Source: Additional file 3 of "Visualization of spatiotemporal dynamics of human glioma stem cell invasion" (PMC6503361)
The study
The authors implant human glioblastoma-derived cells into the brains of nude mice, then follow them by time-lapse imaging of cultured brain slices and by 3D imaging of cleared brains. They compare brain areas, and compare the patient-derived glioma stem cell line hG008 with the conventional glioblastoma line U87.

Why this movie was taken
It is the striatum recording for hG008, the area where these cells were implanted. The brain was taken 45 days after implantation, cut into 200 µm slices and cultured on a membrane insert. Green is Venus fused to firefly luciferase, carried only by the implanted human cells; mouse tissue is unlabelled. Single panel, confocal, one image every 20 min. The caption states a 144 h culture period, but the printed clock runs from 0 to 2 days 22 h 21 min in the last frame, and the scale bar shifts slightly; the clock may restart partway (unsure). Scale bar length is not stated for the movie (100 µm in the related figure).

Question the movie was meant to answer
Do the labelled cells in the striatum change in position, shape or number during culture, and if so how?

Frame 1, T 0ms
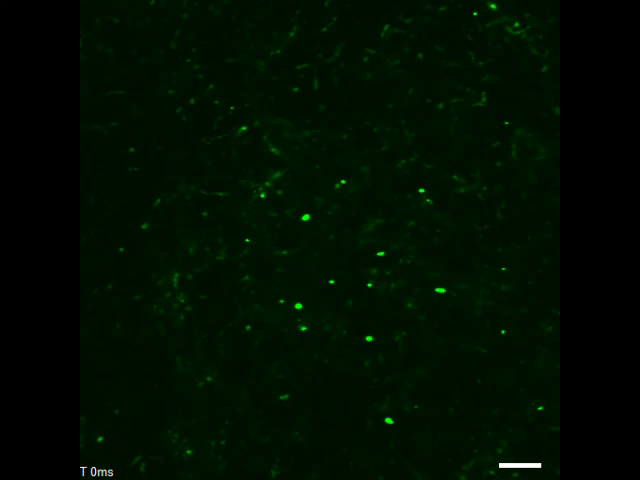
Human hG008 glioma stem cells have spread as separate cells through living mouse striatum, rather than forming a solid mass in this field. Venus fused to luciferase marks only the human cells; the neurons, glia, vessels and striatal axon bundles that surround them are present but unlabelled. In other work, glioma cells invade brain by extending a thin leading process along axons or vessels, then pulling the cell body forward through narrow gaps using actomyosin contraction, often in bursts, and pausing to divide. The slice keeps much of this tissue scaffold but removes blood flow, and cutting injures cells, so the recording tests whether cells settled for 45 days still move, reshape or multiply.

At the start, the population looks mixed. A dozen or so cells are bright, compact and rounded or short oval, mostly in the middle of the field, with no clear processes. Many dimmer profiles are elongated or thread-like, especially in the upper part, and probably include processes and spindle-shaped cells running partly out of the focal plane. The compact cells could be resting, preparing to divide or rounded by slicing damage; brightness alone cannot separate these, and one frame cannot show which cells are motile.

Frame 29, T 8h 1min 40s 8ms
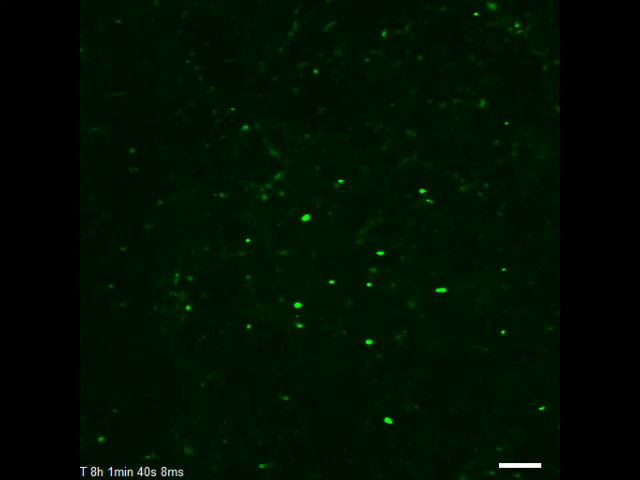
The glioma cells behave as two populations over these eight hours: the compact cells stay almost still, while several elongated ones pull in. Most bright, rounded cells keep their place and shape. A few in the middle of the field creep by less than about a body length, in differing directions, which argues against tissue drift alone. None visibly divides, so there is no sign that their rounding was preparation for mitosis.

In the upper striatum, at least three spindle-like or branched profiles become compact. One shortens between about 2 and 5 h, gathering into a brighter spot near one end of its former length, as expected if actomyosin contraction draws in its processes. This suggests that some threads were whole cells. Contraction could be a migratory pause or translocation step, but rounding of several cells early in culture also fits stress from slicing. Many fine threads fade too, while the compact cells keep or slightly gain Venus brightness. Bleaching is therefore unlikely, and retraction or a focus change explains the fading better; this view cannot separate those two.

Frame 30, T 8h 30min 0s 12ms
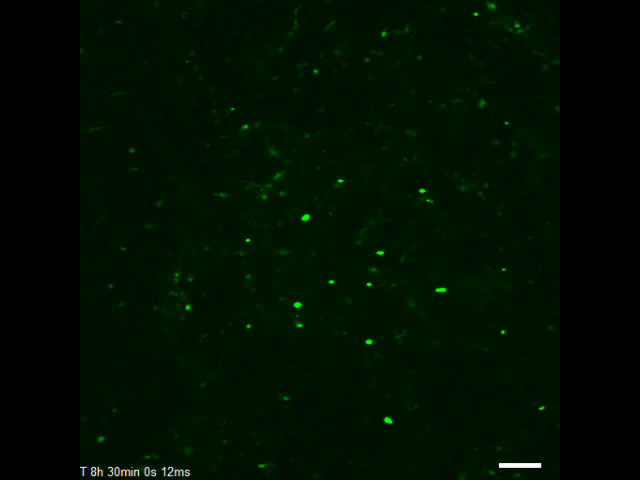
The glioma cells hold their positions and shapes over this half hour. The compact cells in the middle of the field shift by much less than a body length, and none divides. The spindle-shaped cells above them neither advance nor round up further, so the drawing-in seen earlier is not spreading through the population at this moment.

In other slice work, migrating glioma cells often cover ten or more micrometres per hour in bursts. If the scale bar is 100 µm, a cell in a fast burst should have shifted slightly but detectably here, and none clearly has. The interval is too short to tell a pause between bursts from lasting arrest.

One fine process beside the spindle cells looks slightly clearer than before, but the difference is within frame-to-frame flicker. Its persistence shows that not all the thin processes have been lost, and brightness alone is a poor sign of retraction.

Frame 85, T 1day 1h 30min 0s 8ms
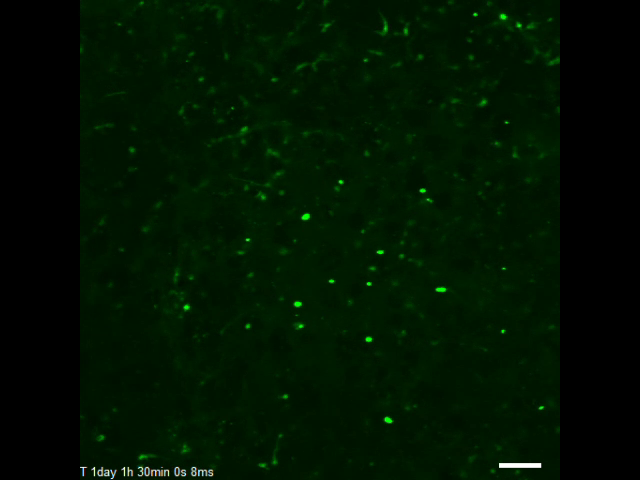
One glioma cell translocates in this interval, while others in the upper striatum open out again and the compact central cells stay put. The moving cell, an oval body near the upper edge that had held still for about 11 h, glides toward a branched neighbour between roughly 11.5 and 15 h, then rounds up and stops. It covers more than its own length (near 30 µm if the scale bar is 100 µm), at about 9 µm per hour, leaving only a dim remnant behind. Such a burst between long rests matches the saltatory migration described in human glioblastoma slices (PMC6301947).

Other cells move processes instead. From about 17 h, a thin process from one upper cell becomes clear and lengthens while its body barely moves. Nearby, a rounded cell dims as a branched profile takes shape beside it, probably the same cell respreading, and another compact cell gains a curved process. In the lower striatum, a thin process comes to link a dim body to a small, fixed spot.

More profiles also appear as the background rises, so part of this gain probably reflects the slice flattening or shifting in focus, rather than new cells. The central cells move less than a body length in 17 h, and none visibly divides; they may be quiescent or damaged.

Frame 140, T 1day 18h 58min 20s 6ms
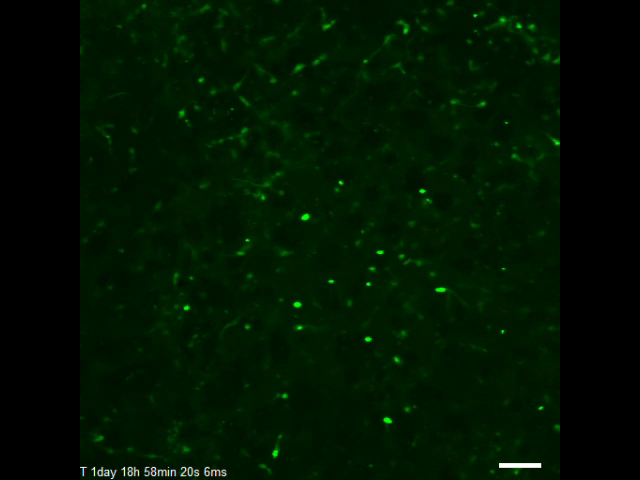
One glioma cell in the lower striatum now draws its body along its own thin process. The process ends in a small spot that stays fixed, and between the start of this interval and about 1 day 13 h the body advances by roughly its own length toward it (near 20 µm if the scale bar is 100 µm), then rests. This fits the extend-then-pull cycle, although a cell shortening onto an anchored tip would look the same.

Near the upper edge, the cell with the curved process pulls it in, rounds up and fades where it stands, by about 1 day 18 h. Beside it, a separate long process brightens from about 1 day 9 h and reaches a small neighbouring spot, with a spindle-shaped body at its other end. Both are visible together for hours, so the first cell did not become the second; it probably left focus, though death is possible. A branched profile close by resolves into two short spindles, and overlapping cells drawing in their processes could explain this as well as division.

The compact central cells hold their places, but one elongated cell gains a faint diagonal process, clear by 1 day 10 h, and later a second. It is probably alive and probing. A dim cell below brightens in place with no dividing parent visible, so it probably entered the focal plane.

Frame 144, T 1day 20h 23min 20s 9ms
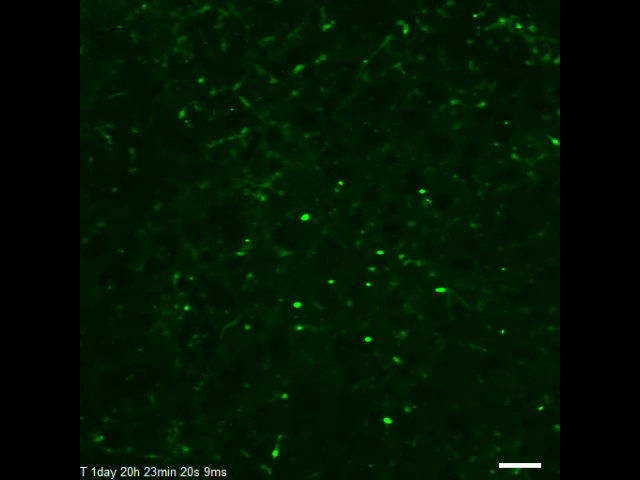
The glioma cells mostly hold still over these 85 minutes, both the compact central cells and the cells that had been reshaping above them. The lower cell that had advanced along its process stays at the same distance from the fixed spot, as it has since about 1 day 13 h. That fits the resting phase between pulls, although a process that no longer carries tension would look the same. The upper spindle keeps its long process to the small neighbouring spot, and its body does not follow it. Of the two short spindles nearby, one looks slightly shorter and rounder, too small a change to call retraction.

The elongated central cell still carries two faint, diverging processes at one end. Their persistence makes flicker unlikely and supports a living cell sampling more than one direction, but neither process clearly lengthens and the body stays put. Without an actomyosin pull on the body, such probing produces no net movement. No cell visibly divides, so local proliferation remains undetected.

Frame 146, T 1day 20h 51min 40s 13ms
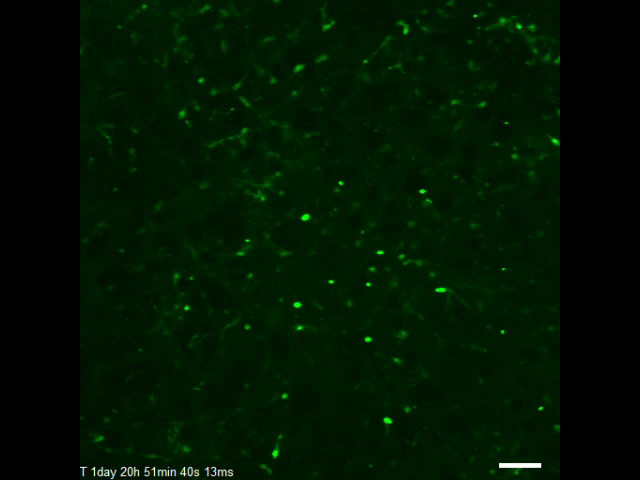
The glioma cells again neither travel nor multiply over these 28 minutes. The compact central cells stay in place, and none visibly divides. The lower cell that had advanced along its process is still at rest, now for about eight hours, so its pulls are separated by pauses much longer than this interval. The upper spindle keeps its long process to the neighbouring spot, with no forward pull on its body; the process may be anchored but not under enough tension to move the cell.

The elongated central cell keeps its two diverging processes, neither clearly longer. Holding both without committing to one suggests that it has not established a single dominant leading process, though this is my inference. A dim cell below the central group fades slightly without moving, and processes on one branched cell in the upper striatum look a little crisper. Opposite changes this small fit slight focus shifts better than retraction or growth.

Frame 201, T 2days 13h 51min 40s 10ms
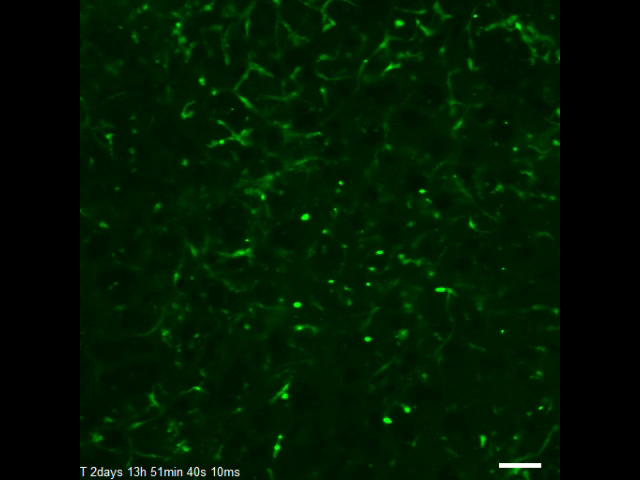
The upper glioma cells enter a second, stronger phase of process growth over these 17 hours, and it also appears in parts of the lower field. The upper spindle with the long process thickens a branch beyond the neighbouring spot within about 6 h, while its body stays put. From about 2 days 5 h, spindles nearby elongate into hooked, forked and V-shaped forms, and an oval cell dims and stretches out. In contrast, a curved cell near the upper edge rounds up in the last 2 h or so. That could be retraction or preparation for mitosis, but no division is visible.

In the lower striatum, the cell that had been resting on its process moves again. Its body takes a second, shorter step toward the fixed spot between about 2 days 1 h and 2 days 8 h, so the long rest was a pause between pulls.

The elongated central cell now favours one process, which lengthens downward while the diagonal one shrinks to a stub. This fits selection of a leading process, yet its body has not moved. Most compact cells keep their places. Many new profiles could be neighbouring layers entering focus as the slice thins, so they do not show proliferation.

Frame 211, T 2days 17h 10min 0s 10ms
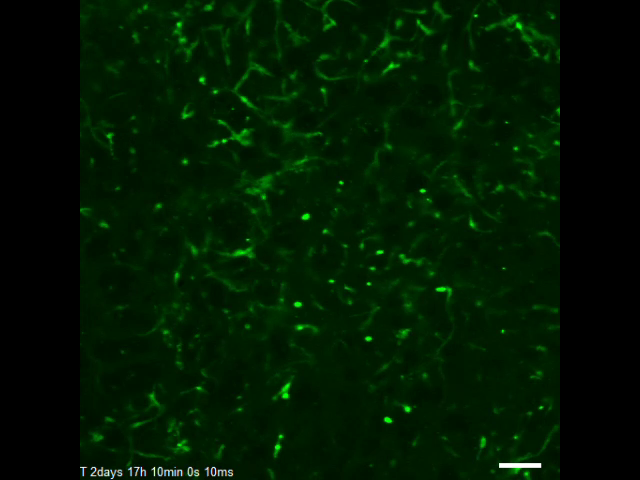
The glioma cells keep remodelling their processes over these three hours, without clear movement of their bodies. The elongated central cell shows this best: its favoured process is now more continuous and can be followed farther down, while the diagonal stub has almost gone. This strengthens the case for one dominant leading process. The body has not followed, so extension and pulling remain uncoupled, perhaps because the tip lacks firm adhesion or contraction has not started.

Growth is not uniform. A hooked cell in the upper left gradually loses its curve and becomes a shorter, forked form, probably by retraction, while a neighbouring V-shaped cell stays open. The rounded cell near the upper edge dims without producing visible daughters. This weakens the mitosis reading but does not exclude it, since the cell may be leaving focus.

Several faint threads become clearer through growth or focus change. The compact central cells still hold their places, and no division is visible.

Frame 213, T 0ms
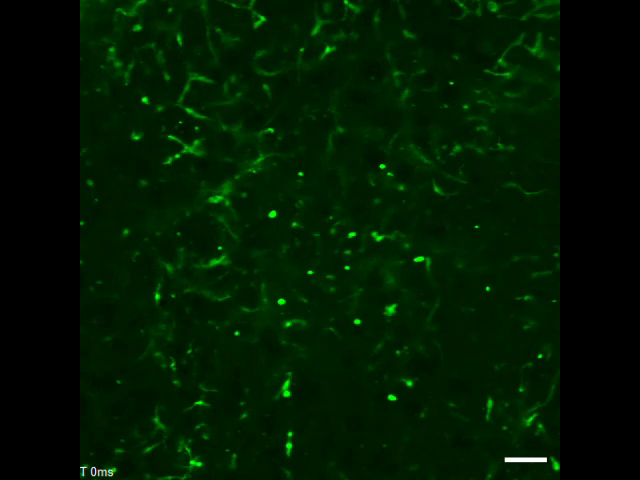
The glioma cells keep their arrangement while the clock returns to zero, which confirms a restart. The whole field has turned by 11 degrees, with spacing between the cells preserved, so the slice was probably repositioned between recordings (perhaps for fresh medium). This apparent displacement is not migration. The first run ended at about 65 h, well short of the stated 144 h, so this is the same culture continuing; the length of the gap is unknown.

After allowing for that rotation, a few cells have changed shape. An elongated profile in the upper striatum is now a short, bright hook, and the small forked cell that had lost its curve is rounder, while the V-shaped cell stays open. The changed cells probably drew in their processes, by actomyosin contraction or handling stress. The elongated central cell's favoured process now looks broken, but its lower segment persists where expected, favouring a tilt out of focus over retraction. Several compact cells brighten in place, probably for the same reason. No division is visible.

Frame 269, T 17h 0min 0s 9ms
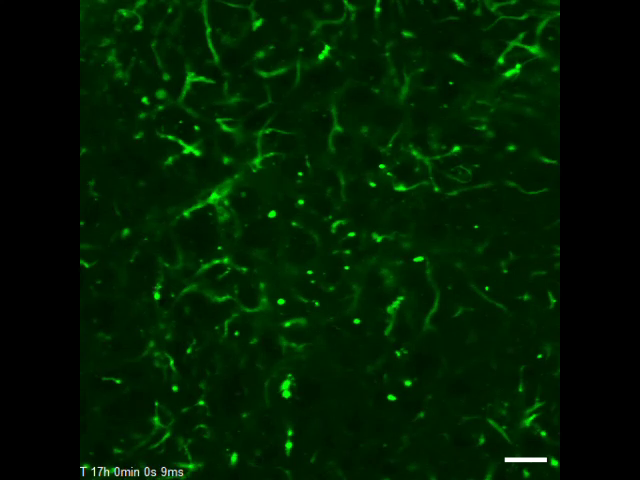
The glioma cells return to process growth after the slice was repositioned, again with their bodies largely fixed. The labelled area stays flat for about 5 h, although an irregular cell in the lower centre starts a downward process within 3 h. From about 7 h a large upper cell sends a process away from its existing one, and by 14 to 17 h this is thick and bright-tipped. The body stays between the two, so opposing pulls may balance. Nearby, a bright hook opens into an L-shaped profile, probably by respreading, while a chain of elongated profiles breaks up into a short V, consistent with retraction.

At about 16.5 h, one tapered cell in the upper left loses its long process within a single imaging step and becomes a smooth sphere, still round at 17 h. This is the clearest mitosis-like rounding so far. In other slice work, dividing glioma cells retract their processes and finish mitosis in under 3 h (PMC6301947). Abrupt retraction under stress would look similar, and no daughters are visible yet.

The elongated central cell's leading process becomes continuous again by about 11 h, supporting temporary loss of focus, though regrowth is possible. A quiet period also followed the first mounting, suggesting recovery from handling or gradual slice settling. The compact cells hold their places.

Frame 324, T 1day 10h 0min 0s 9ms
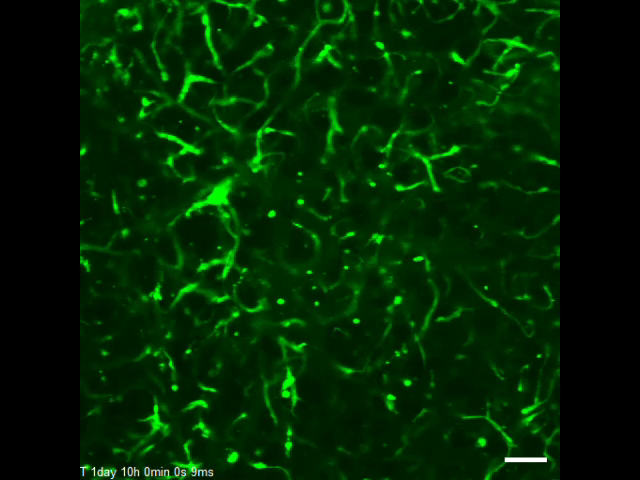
The glioma cells keep adding and strengthening processes while most bodies stay fixed, so the striatum fills with a denser mesh with little migration. The upper-left cell that had rounded stays spherical until about 20 h, then dims and opens into a branched, V-like profile by 22 h. Rounding for about 4 h followed by respreading fits a division, but two separate daughters are never resolved, so simple retraction and respreading remains possible.

From about 20 h, the large upper cell gains a third, curved process. Its course shows faintly before it brightens, suggesting thickening or better focus as well as tip growth, and by 1 day 10 h it appears to meet the cell below. In other work, glioma cells link through tumour microtubes, but overlap in depth could look the same. The elongated central cell's leading process also extends farther in the last hours, still without pulling the body. At the lower right, a short spindle gains a long, angular branch, and near the edge there a small bright body slides along a thread. In contrast, a cell near the centre loses its tail and becomes compact.

Several processes curve round dark, rounded areas, probably unlabelled axon bundles steering them. The general brightening suggests further slice settling or rising Venus content.

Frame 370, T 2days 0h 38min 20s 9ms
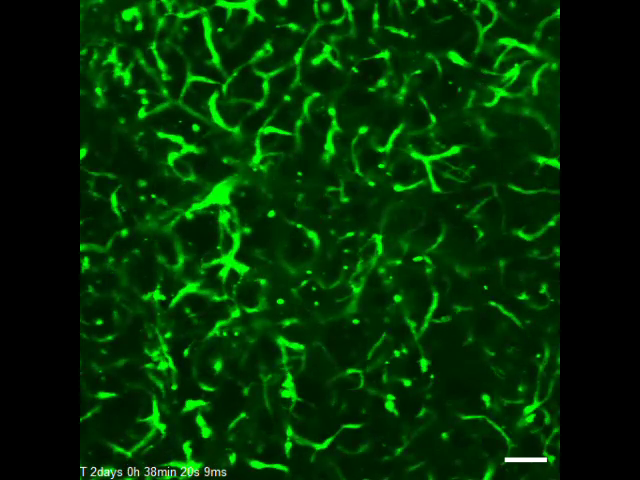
The glioma cells keep building the mesh by filling and extending processes, still without clear migration of their bodies. In the upper striatum, a thin curved process thickens into a bright crescent from about 1 day 15 h, while the process meeting its upper end later dims. Cytoplasm may be moving between branches, though a slight focus shift could look similar. The large upper cell's downward process also thickens, and the cell at its far end becomes star-shaped; this supports contact but cannot establish a microtube.

Growth is clearest in the lower centre, where a short branch visible by about 1 day 17 h extends sideways in steps into a wide V. Elsewhere, a long, hook-ended process on the right shortens late, probably by retraction.

The elongated central cell's leading process now ends in a bright swelling while its upper part fades. That could be cytoplasm moving forward or another cell entering focus; the compact body remains behind. Several compact cells persist in place and others dim or vanish, without visible division.

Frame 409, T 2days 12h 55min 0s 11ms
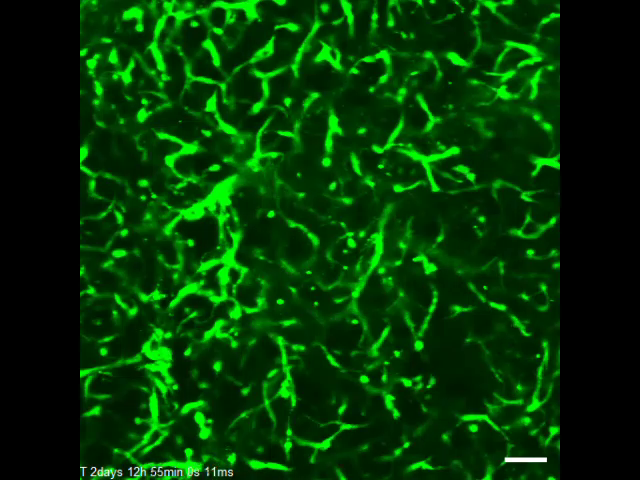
The glioma cells strengthen their connections in the lower left striatum while losing some long processes elsewhere, so the mesh is being rearranged as well as enlarged. A cluster there brightens and becomes denser from about 2 days 3 h. A faint process beside it is continuous by nearly 7 h and thick by 13 h. Cytoplasm filling an existing thin path could explain this, as could the process rising into focus. The large upper cell's signal thickens along its lower-left process, while the star-shaped cell below sends an arm down toward its neighbour after about 8 h, along a beaded thread already present. This strengthens the case for close contact, not for a proven microtube.

In contrast, the upper crescent breaks and compacts, and right of centre a long process with a swollen end becomes beaded and loses its lower part. If this is the elongated central cell's leading process, its extension has not brought the body forward so far. A lower-central cell gains an oblique branch instead. On the right, one bright swelling slides along a curved process toward another; it could be a cell body or cytoplasm moving. No cell visibly divides.

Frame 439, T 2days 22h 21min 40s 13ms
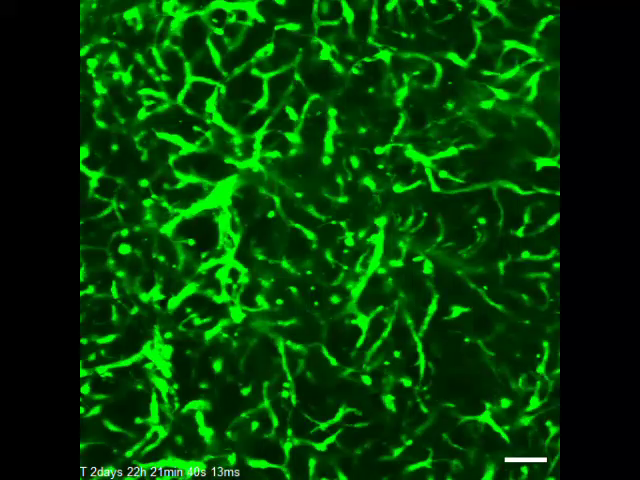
The glioma cells close more of the mesh in the upper left striatum in this final stretch, still by moving processes more than bodies. Between about 2 days 16 h and 21 h, an arm grows sideways from the junction above the large bright cell and joins a small spot already there. A nearby faint path thickens and completes a polygon, so filling, or rising into focus, contributes alongside tip growth. Many processes now reach the ceiling of the Venus display, so part of their thickening may be overstated.

Near the upper edge, one rounded body travels up along its process by about 45 µm (if the scale bar is 100 µm), or near 5 µm per hour. It could be a migrating cell or a swollen tip being drawn in.

Right of centre, the process that had lost its lower part extends again past its swollen end, which blends into a longer strand, so the loss was a pause. At the lower right, an arched profile and its round neighbour give way to a three-armed cell, through respreading or merged overlap. A lower-central body dims into beads, while one oval cell on the left becomes rounder, without dividing.

Across both runs, these settled cells mainly change shape; most bodies barely travel, and proliferation remains unproven.

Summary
Human glioma stem cells live here as separate cells among unlabelled mouse axons, vessels and glia. In other work, such cells invade by extending a process and then pulling the body after it, in bursts between rests (PMC6301947). Here extension mostly ran without the pull, but a few cells did move. In the first run, several upper cells drew in during the first 8 h, probably from slicing stress, and reopened from about 17 h. One upper-edge cell glided more than its own length between about 11.5 and 15 h. A lower cell advanced along its own process toward a fixed spot from 1 day 1 h to 1 day 13 h, rested about 12 h, then took a second step by 2 days 8 h. Process growth strengthened by 2 days 14 h, and an elongated central cell came to favour one of two processes.

The clock then restarted and the slice was rotated by 11 degrees, probably by handling. After about 5 h with little net change, growth resumed. By 1 day 10 h processes formed a branched mesh, and by 2 days 22 h it was dense and partly polygonal, through tip growth, thickening and probably cells entering focus. Some processes retracted meanwhile. Compact central cells mostly stayed put, though later some dimmed or became hard to follow.

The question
The movie answers partly. Shape clearly changes: cells that are compact or faint at the start become elongated and branched by 2 days 14 h of the first run, and a mesh fills the field by 2 days 22 h of the second. Position changes little for most: the compact cells shift by less than a body length across the first run, and keep their spacing through the rotation. A small minority move one to two body lengths, at a few to about nine micrometres per hour if the scale bar is 100 µm. Number is unresolved. One cell rounded abruptly at 16.5 h of the second run and reopened as a branched form by 22 h, which fits mitosis, but separate daughters were not resolved. Labelled area rises steeply, from under 1% of the central field to nearly half. Several compact cells stay similar in brightness, so higher detector gain alone does not explain it; slice settling, rising Venus content and a signal near its ceiling could all add to real growth. The restart also leaves a gap of unknown length.

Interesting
1. Compact, bright bodies stay still while neighbours remodel. They could be quiescent cells, or dead cells or autofluorescent debris. I am confident of the immobility over the first run, not its cause. Viability dye, Ki67 and human nuclear antigen staining, plus a spectral check for autofluorescence, would separate these.

2. Processes curve round dark, rounded areas and later close polygons. Axon bundles or vessels may steer them, and contacting cells may form tumour microtubes. The pattern is clear; guidance is moderately likely and true connection uncertain, since overlap in depth looks alike. Myelin and vessel stains, z-stacks, and dye transfer or calcium imaging with gap-junction block would test this.

3. Growth follows a quiet period after both mounting and repositioning: labelled area is flat for about 10 h, then about 5 h. Handling may trigger retraction, or fresh medium may stimulate regrowth, but slice settling is a strong alternative, since slices from cortex, subventricular zone and corpus callosum also brighten with time. My confidence is low, with only two episodes. Repositioning slices with and without a medium change, during z-stack imaging with an independent tissue marker, would test it.

